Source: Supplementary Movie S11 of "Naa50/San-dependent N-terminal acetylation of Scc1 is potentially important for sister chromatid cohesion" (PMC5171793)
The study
The authors ask what the N-terminal acetyltransferase Naa50/San does in Drosophila cells during mitosis, and how it relates to Scc1, a subunit of the cohesin complex. They deplete San by RNAi in cultured Drosophila S2 cells, with or without added Scc1 constructs, and film live cells.

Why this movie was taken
It is the control of the Scc1 expression experiment. The cell was transfected with the empty plasmid (pHW) and treated with control double-stranded RNA for 96 hours. It stably expresses GFP-Histone H2B (green, chromosomes) and mCherry-α-tubulin (red, microtubules). Three panels show the same field: left, grey, matching the red tubulin signal; middle, grey, matching the green histone signal; right, the merge. The single-channel panels are unlabelled and were identified from the merge. Each frame is a maximum projection of 5 planes 0.8 µm apart, one every 30 s; the printed clock (h:min:s) runs from 00:00:00 to 00:35:30. No scale bar in the frames.

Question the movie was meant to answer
How do the chromosomes and microtubules of a control cell behave over the recording, for comparison with San-depleted cells and cells given Scc1 constructs?

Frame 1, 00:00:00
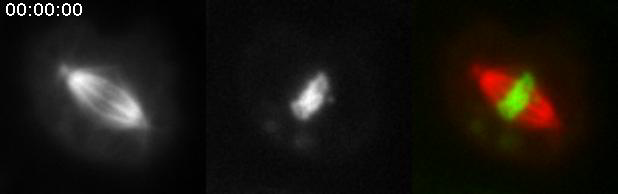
This Drosophila S2 cell is in metaphase, or very close to it, with its sister chromatids apparently still held together. mCherry-α-tubulin marks a bipolar spindle whose fibre bundles converge on two poles, and GFP-H2B shows the condensed chromosomes packed into a plate across the spindle's middle, perpendicular to its axis. A small histone-positive spot beside the plate could be a protruding chromosome arm or a small chromosome not fully aligned; one frame cannot say which.

From other work, the plate is a balance of forces. Kinetochore microtubules pull sisters toward opposite poles, while cohesin, a ring closed by Scc1, resists and so generates tension. Once all kinetochores are attached, the spindle checkpoint is satisfied, APC/C triggers securin and cyclin B destruction, and separase cleaves Scc1, freeing the sisters. Naa50/San acetylates protein N-termini, and its loss is known to weaken cohesion; sisters that part too early scatter and cannot hold a plate.

This cell has control dsRNA and empty plasmid, so it sets the baseline: whether the plate holds, and whether and when the sisters separate together. The compact plate suggests that cohesion is working, although H2B cannot resolve individual sister pairs, and we do not know how long the cell has been in mitosis.

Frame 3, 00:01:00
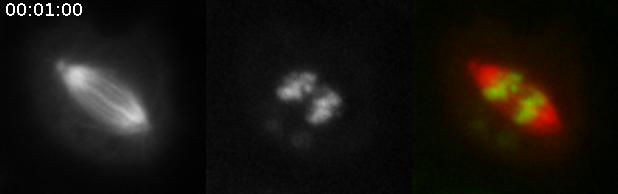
The cell has entered anaphase: its sister chromatids have come apart and are moving to opposite poles. The single H2B plate broadens and loosens by 00:00:30, and by 00:01:00 it is two groups of similar size, linked only by faint histone signal at one edge, probably trailing arms. Such near-synchronous parting across the whole plate is what separase cleaving Scc1 would produce, though neither protein is imaged. It argues against premature, scattered loss of cohesion and supports the earlier reading that the plate was held together.

The poles move only slightly farther apart, by somewhat under a tenth, while the chromatids close much of the distance to them, so this is mainly anaphase A with spindle elongation perhaps just beginning. In Drosophila cells, kinetochore fibres shorten by tubulin loss at both kinetochores and poles. In most S2 cells the two movements start together rather than in sequence (PMC3080273). Tubulin bundles still span the gap between the groups, probably interpolar microtubules that could drive spindle elongation. The small histone spot stays beside the nearer group, so its identity remains open.

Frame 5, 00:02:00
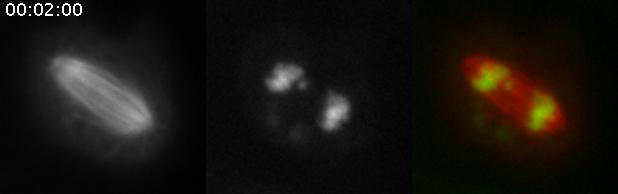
The cell continues anaphase A, with anaphase B now contributing a little more. The two chromatid groups nearly double their separation, and each closes in on its pole, so kinetochore fibres are still shortening. Pole-to-pole distance again grows by less than a tenth, mostly after 00:01:30, which is too little to explain the chromatids' travel. Probably, interpolar microtubules are sliding apart. In Drosophila embryos, kinesin-5 is proposed to drive this sliding, and cyclin B loss lets it lengthen the spindle by switching off depolymerisation at the poles; in S2 cells that poleward flux falls but does not stop (PMC3080273).

Tubulin becomes less concentrated near the poles and more even along a blunter spindle, as expected when kinetochore fibres shorten while interpolar bundles persist between the chromatids.

The histone signal linking the groups disappears, consistent with trailing arms finishing separation without a lasting bridge. One small histone spot trails on the inner side of one group but travels poleward with it, so it is probably an arm tip or small chromosome rather than a chromosome left behind.

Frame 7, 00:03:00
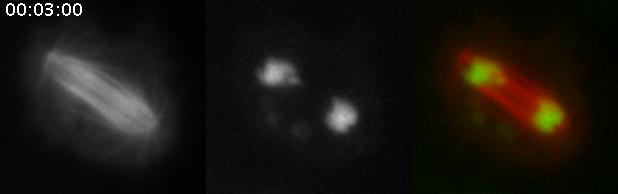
The cell is now mainly in anaphase B: spindle elongation takes over as anaphase A slows. The chromatid groups move apart by roughly another quarter and the poles by about a tenth, so elongation could account for most of the separation. The remainder is the groups' last approach to the poles.

The spindle narrows as it lengthens, and its tubulin gathers into straight bundles between the groups, as expected if kinetochore fibres have shortened and interpolar microtubules are sliding and bundling. Fine astral microtubules fan out from the poles more clearly, probably because falling Cdk1 activity lets them grow longer. In other cells, asters help position the furrow, but no cleavage is visible yet.

Each chromatid group becomes more compact and rounder. The trailing histone spot almost merges with its group, supporting an arm or small chromosome that segregated normally. No chromatin is visible at the midzone.

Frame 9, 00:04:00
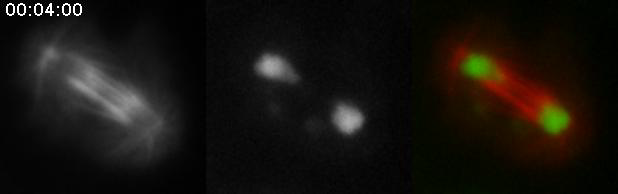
The cell is in late anaphase B and is rebuilding its spindle into a central spindle. Tubulin thins out between each pole and the chromatids but stays in straight bundles between the two groups, probably because kinetochore fibres have nearly gone and antiparallel interpolar microtubules persist. In other Drosophila cells, PRC1/Feo and kinesins such as Pavarotti stabilise these overlaps and help signal where the furrow forms. Astral fibres stand out more at both poles, but no furrow is visible.

The chromatid groups separate by about another sixth, while the poles move apart by somewhat over a twentieth. Elongation therefore explains at least half of this, and only a small approach of the chromatids to their poles remains, so anaphase A is nearly over.

Each group becomes smoother and rounder, consistent with the chromosomes packing together before nuclear reformation. The trailing spot remains as a tapered tail, still attached to its group and without a bridge. Two very faint histone spots lie in the cytoplasm beside the spindle, where they have been since the metaphase plate. They have hardly moved apart while the chromatids separated, so the spindle is apparently not pulling them the same way; their identity is unclear.

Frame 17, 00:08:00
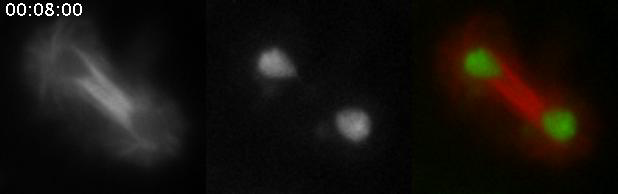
The cell is moving from anaphase B towards telophase and cytokinesis. Chromatid separation slows sharply after about 00:04:30, gaining only about a tenth in four minutes. The poles seem to hold roughly the same spacing, though their foci become too diffuse to measure well, so spindle elongation is probably nearing its end.

The central spindle compacts, its separate tubulin bundles drawing together between the groups. Astral fibres spread around the chromatids into the surrounding cytoplasm. The cytoplasmic tubulin hints at a waist by 00:08:00, and early furrow pressure could be gathering the bundles, but without a membrane or actomyosin marker this remains tentative.

The tapered chromatin tail shortens, mostly after 00:06:30, so it is retracting into its group. A tiny, very faint H2B spot appears just beyond its tip, at the central spindle, from about 00:06:00 and stays there as the tail withdraws. It could be a scrap of trailing chromatin left at the midzone, but it is close to the detection limit. Both groups become slightly broader, perhaps beginning to decondense.

The two faint cytoplasmic histone spots now move apart by more than half their earlier spacing, each towards its nearer group. They do so after the chromatids have nearly stopped, so cytoplasm parting into the future daughters probably carries them; kinetochore-driven segregation is less likely.

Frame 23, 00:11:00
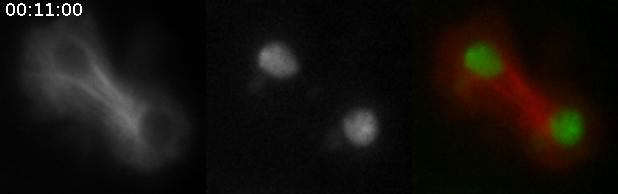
The cell is in telophase and has probably begun cytokinesis. The cytoplasmic tubulin takes on a clearer dumbbell shape with a waist between the chromatid groups, strengthening the earlier hint of a furrow. The central spindle narrows there and its bundles splay toward the upper daughter, as expected if an actomyosin ring, not imaged here, is squeezing them together. Midzone tubulin dims while the cell's overall tubulin signal holds steady, so microtubules are probably turning over and spreading into the cytoplasm rather than bleaching.

The chromatid groups gain only about 8% in separation, so anaphase movement is nearly finished. The tapered tail is absorbed by 00:11:00, leaving two rounded masses. The tiny H2B spot stays at the midzone, between the masses and detached from both, so a small piece of chromatin may have failed to follow its group; it is too faint and small to be a whole large chromosome. Microtubules outline a tubulin-poor zone around each mass, most clearly in the lower daughter. This fits nuclear envelope reassembly, but dense chromatin alone could exclude tubulin.

The two faint cytoplasmic histone spots separate by roughly another half, each staying beside its own mass. They again outpace the chromatids, which supports carriage with the cytoplasm as the cell divides in two.

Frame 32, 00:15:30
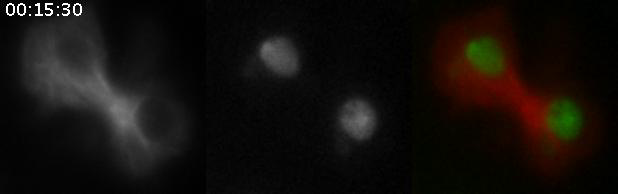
The cell is in cytokinesis: the waist deepens from both sides, mostly after 00:14:00, making the earlier furrow call much firmer. The central spindle's bundles, still partly separate at 00:13:00, converge into one bright focus at the waist by 00:15:30 and splay into both daughters. An actomyosin ring is probably gathering them into a compact, midbody-like bundle, so the earlier midzone dimming was not lasting disassembly there. Tubulin still passes through the waist, and without a membrane marker closure cannot be judged.

The chromatin masses reach their widest separation at about 00:13:00, then draw back together, ending about 6% closer than at 00:11:00. Spindle elongation has therefore ended, and the daughters are probably relaxing or shifting as the furrow tightens.

Both chromatin masses broaden, by roughly an eighth in area, and H2B becomes dimmer within them. This fits decondensation and nuclear growth diluting the histone, though bleaching or display changes could contribute. The faint cytoplasmic histone spots move a little farther apart beside their own masses without joining them. The tiny midzone H2B spot fades below reliable detection after about 00:12:30; it may have moved out of focus or dispersed. No chromatin strand or obvious mass lies in the waist to obstruct division.

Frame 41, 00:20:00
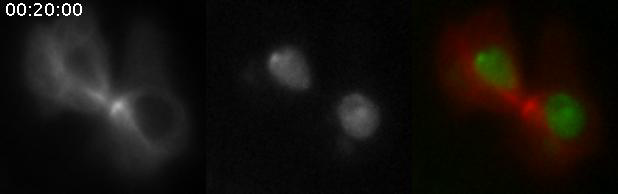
The cell is in late cytokinesis and now has a midbody-like structure: the waist tightens and the central spindle's tubulin condenses into a small bright focus, most clearly by 00:18:30. The constricting ring, not imaged here, has probably compacted the antiparallel microtubules. Tubulin bundles still fan from the focus into both daughters, and neither abscission nor membrane closure can be judged.

The chromatin masses draw together by about another 15%, mainly because the upper one moves toward the midbody. It also becomes teardrop-shaped, with its narrow end facing the midbody. Microtubules may be pulling or squeezing this nucleus, or cell-shape changes may be moving it; no chromatin extends into the bridge, which argues against a trapped chromosome.

A brighter H2B spot sharpens at its pole-facing end, possibly clustered pericentromeric heterochromatin, since centromeres lead in anaphase. The lower nucleus stays round and looks slightly broader and more even, with tubulin outlining it, consistent with continuing decondensation and nuclear growth.

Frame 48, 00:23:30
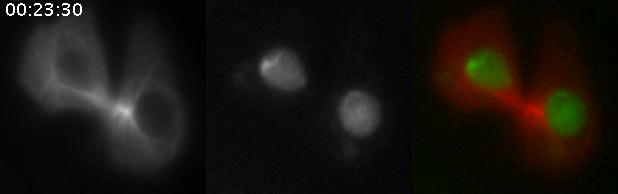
The daughters remain joined in late cytokinesis while their nuclei take on interphase form and their microtubules reorganise around the midbody. The upper nucleus backs away from the midbody, reversing its earlier approach, and its teardrop tip shortens into a rounder outline. No chromatin strand follows, so the distortion was temporary, more consistent with squeezing or microtubule pull than with trapped chromatin.

The midbody's tubulin focus shifts closer to the lower nucleus, staying bright but becoming less compact after 00:22:00. In the upper daughter, a bundle extends from it beneath the nucleus towards the far side. By 00:23:30 a straight fibre runs past the lower nucleus into a thin, faint lobe of cytoplasm. This lobe is not a new protrusion: it is part of the mother cell's flat margin, visible since early anaphase, which the deepening cleft has cut off from the upper daughter and left with the lower one. Microtubules are probably now growing into it. Persistent bundles suggest that abscission has not happened, though membrane continuity cannot be judged.

The bright H2B spot in the upper nucleus broadens into a short streak at its pole-facing edge, still compatible with clustered heterochromatin. The lower nucleus hardly changes, and each faint histone spot stays beside its own nucleus, outside it.

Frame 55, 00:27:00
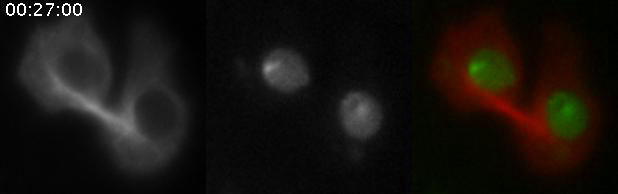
The daughters are still in late cytokinesis, and the microtubules joining them gather into a tighter bridge bundle as the nuclei take on more interphase structure. The bright tubulin focus beside the lower nucleus fades and spreads from about 00:24:30. By 00:27:00 a straight bundle runs from beneath the upper nucleus, through the bridge, to the lower nucleus, and at its narrowest it has lost about a third of its width since 00:25:30. The earlier "midbody" focus may therefore have been partly a transient convergence of bundles; turnover, sliding or focus could explain its loss. The narrowing bundle shows that the furrow is not regressing and is probably still tightening, while its continuity argues against completed abscission.

From 00:25:00, the lower nucleus develops a small H2B-poor patch near its edge, with a brighter spot beside it. This is probably a reforming nucleolus next to heterochromatin, where Drosophila rDNA lies, although nuclear rotation or focus could have revealed existing structure. The upper nucleus rounds further and keeps its bright spot, while nuclear spacing barely changes. The faint histone spots remain outside both nuclei.

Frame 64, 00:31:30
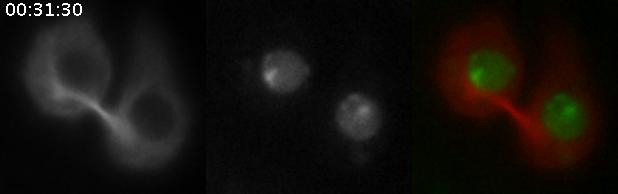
The daughters are still joined by a bridge that finishes tightening and then bends. The tubulin bundle narrows by about a further third, nearly all of it by 00:29:00, and then keeps its width. From about 00:30:00 it curves where it enters the upper daughter, so that by 00:31:30 it is a slender neck fanning into both cells. This supports the view that the furrow was not regressing. The ring, not imaged here, may have completed its constriction, or the bridge may be maturing and shedding microtubules. Tubulin still crosses the neck, so there is no sign of completed abscission.

In the upper daughter, the bundle bends around the nucleus and meets fibres along its pole-facing side. The cell also rounds and bulges beside the neck, so its changing shape probably bends the bundle. A centrosome could lie where the fibres meet, but interphase S2 centrosomes are known to nucleate few microtubules.

The upper nucleus turns by about 30°: its bright H2B spot and the blunt remnant of its teardrop tip, on opposite sides, move around the edge in the same sense and by similar amounts, as they would if the whole nucleus rotates. The lower nucleus turns much less and keeps its H2B-poor patch, favouring a real nucleolus over flicker. Both nuclei have stopped growing in area. Nuclear spacing barely changes, and the faint histone spots remain outside.

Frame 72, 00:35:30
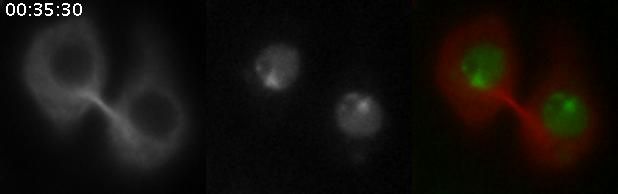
The daughters are still joined at the end of the recording, and they pull slightly apart on a persistent slender bridge. The nuclei separate by about 7%, nearly all after 00:33:00 as the upper one moves away from the neck, probably because the daughters are shifting or changing shape. The bridge bundle keeps its width but straightens and dims slightly, while its curved extension beneath the upper nucleus shortens and fades, suggesting microtubule turnover or release. Tubulin still spans the neck, so abscission is not evident.

The upper nucleus rotates further and faster, by nearly 50° in four minutes. Its bright H2B spot travels around its edge, away from the pole-facing side to the flank, and the blunt tip opposite moves with it; an H2B-poor patch emerges near the spot's former position by 00:34:00. The lower nucleus turns little by comparison and keeps its own pattern, so movement of the whole dish or field does not explain this. Forces inside the upper daughter, perhaps from the changing microtubules or cell shape, probably turn the nucleus. The patch may be a nucleolus, as in the lower nucleus. The upper faint histone spot becomes hard to see, while the lower one persists.

This control therefore parted its sisters together into two similar nuclei without a lasting bridge or scattered chromosomes, the reference for San depletion, although the faint spots remain unidentified.

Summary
This S2 cell takes a bipolar metaphase spindle through to two daughters still joined by a bridge. At 00:00:00, spindle microtubules hold condensed chromosomes in a compact plate. By 00:01:00 the chromatids have split into two similar groups, as expected when separase cleaves Scc1, though neither is imaged. They approach the poles (anaphase A) while the spindle lengthens slightly, then elongation (anaphase B) contributes most of the movement from about 00:02:00 to 00:04:00, probably by interpolar microtubule sliding. Such overlap is usual in S2 cells (PMC3080273). Separation slows sharply after about 00:04:30.

The remaining microtubules bundle into a central spindle. A waist is clear by 00:11:00 and deepens to 00:15:30, when the bundles converge into a midbody-like focus, probably squeezed by an actomyosin ring. That focus spreads after about 00:24:30, and the bridge bundle narrows to about half its width by 00:29:00, so the furrow does not regress. A slender tubulin bridge remains at 00:35:30. Meanwhile the chromatin masses round up, roughly double in projected area between 00:05:00 and about 00:26:00, then stop growing and develop internal texture, consistent with decondensation into interphase nuclei. The movie does not show completed abscission.

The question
In this control, the chromosomes hold a plate, part together within about a minute and reach two poles without a lasting bridge or widespread scattering (00:00:00 to 00:03:00). The microtubules change from a bipolar spindle to a central spindle (00:04:00 to 00:11:00), then to a narrow intercellular bridge (00:15:30 to 00:35:30). In the paper's matching San-depleted, empty-plasmid movie, by contrast, chromatin is already scattered along the spindle in the first frame and does not form a compact plate.

The movie answers clearly for late mitosis in this cell, but only partly as a baseline. It starts at the plate, so alignment and metaphase duration are unseen. Cohesion is inferred, because H2B does not resolve sister pairs. A few faint H2B spots remain unidentified, and one cell cannot show variation or prove any San or Scc1 effect.

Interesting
Two faint H2B spots lie off the spindle, already apart at 00:00:00. They hardly separate while the chromatids do, then move apart about threefold between 00:04:00 and 00:15:30 and accompany different daughters. The dividing cytoplasm probably carries them, so micronuclei, H2B aggregates or out-of-focus chromatin are all possible; segregating sister chromatids are unlikely. DNA dye, a centromere marker and full z-stacks would distinguish these.

A much smaller H2B spot appears at the central spindle near the tip of one group's trailing chromatin tail, from about 00:06:00 to 00:12:30, then fades. It may be a scrap of chromatin left behind. Confidence is low because it is barely above background. A DNA dye and a telomere or centromere marker, imaged with finer z-steps, would test this.

The upper nucleus becomes teardrop-shaped towards the midbody around 00:20:00, then largely recovers by 00:23:30. Bridge microtubules may pull it, or the furrow may squeeze it. The deformation is clear, its cause is not. Lamin and myosin markers, with local laser cutting of the bundle, could test this.

The upper nucleus then rotates by about 100° between 00:20:00 and 00:35:30, mostly after 00:28:00. Its bright H2B spot and the remnant of its tip turn together, while the lower nucleus turns little, so rotation of the nucleus is much more likely than rearranging chromatin. Microtubules or the cell's changing shape could drive it. Tracking a nuclear-pore marker in 3D, with and without microtubule depolymerisation after furrowing, would test this.

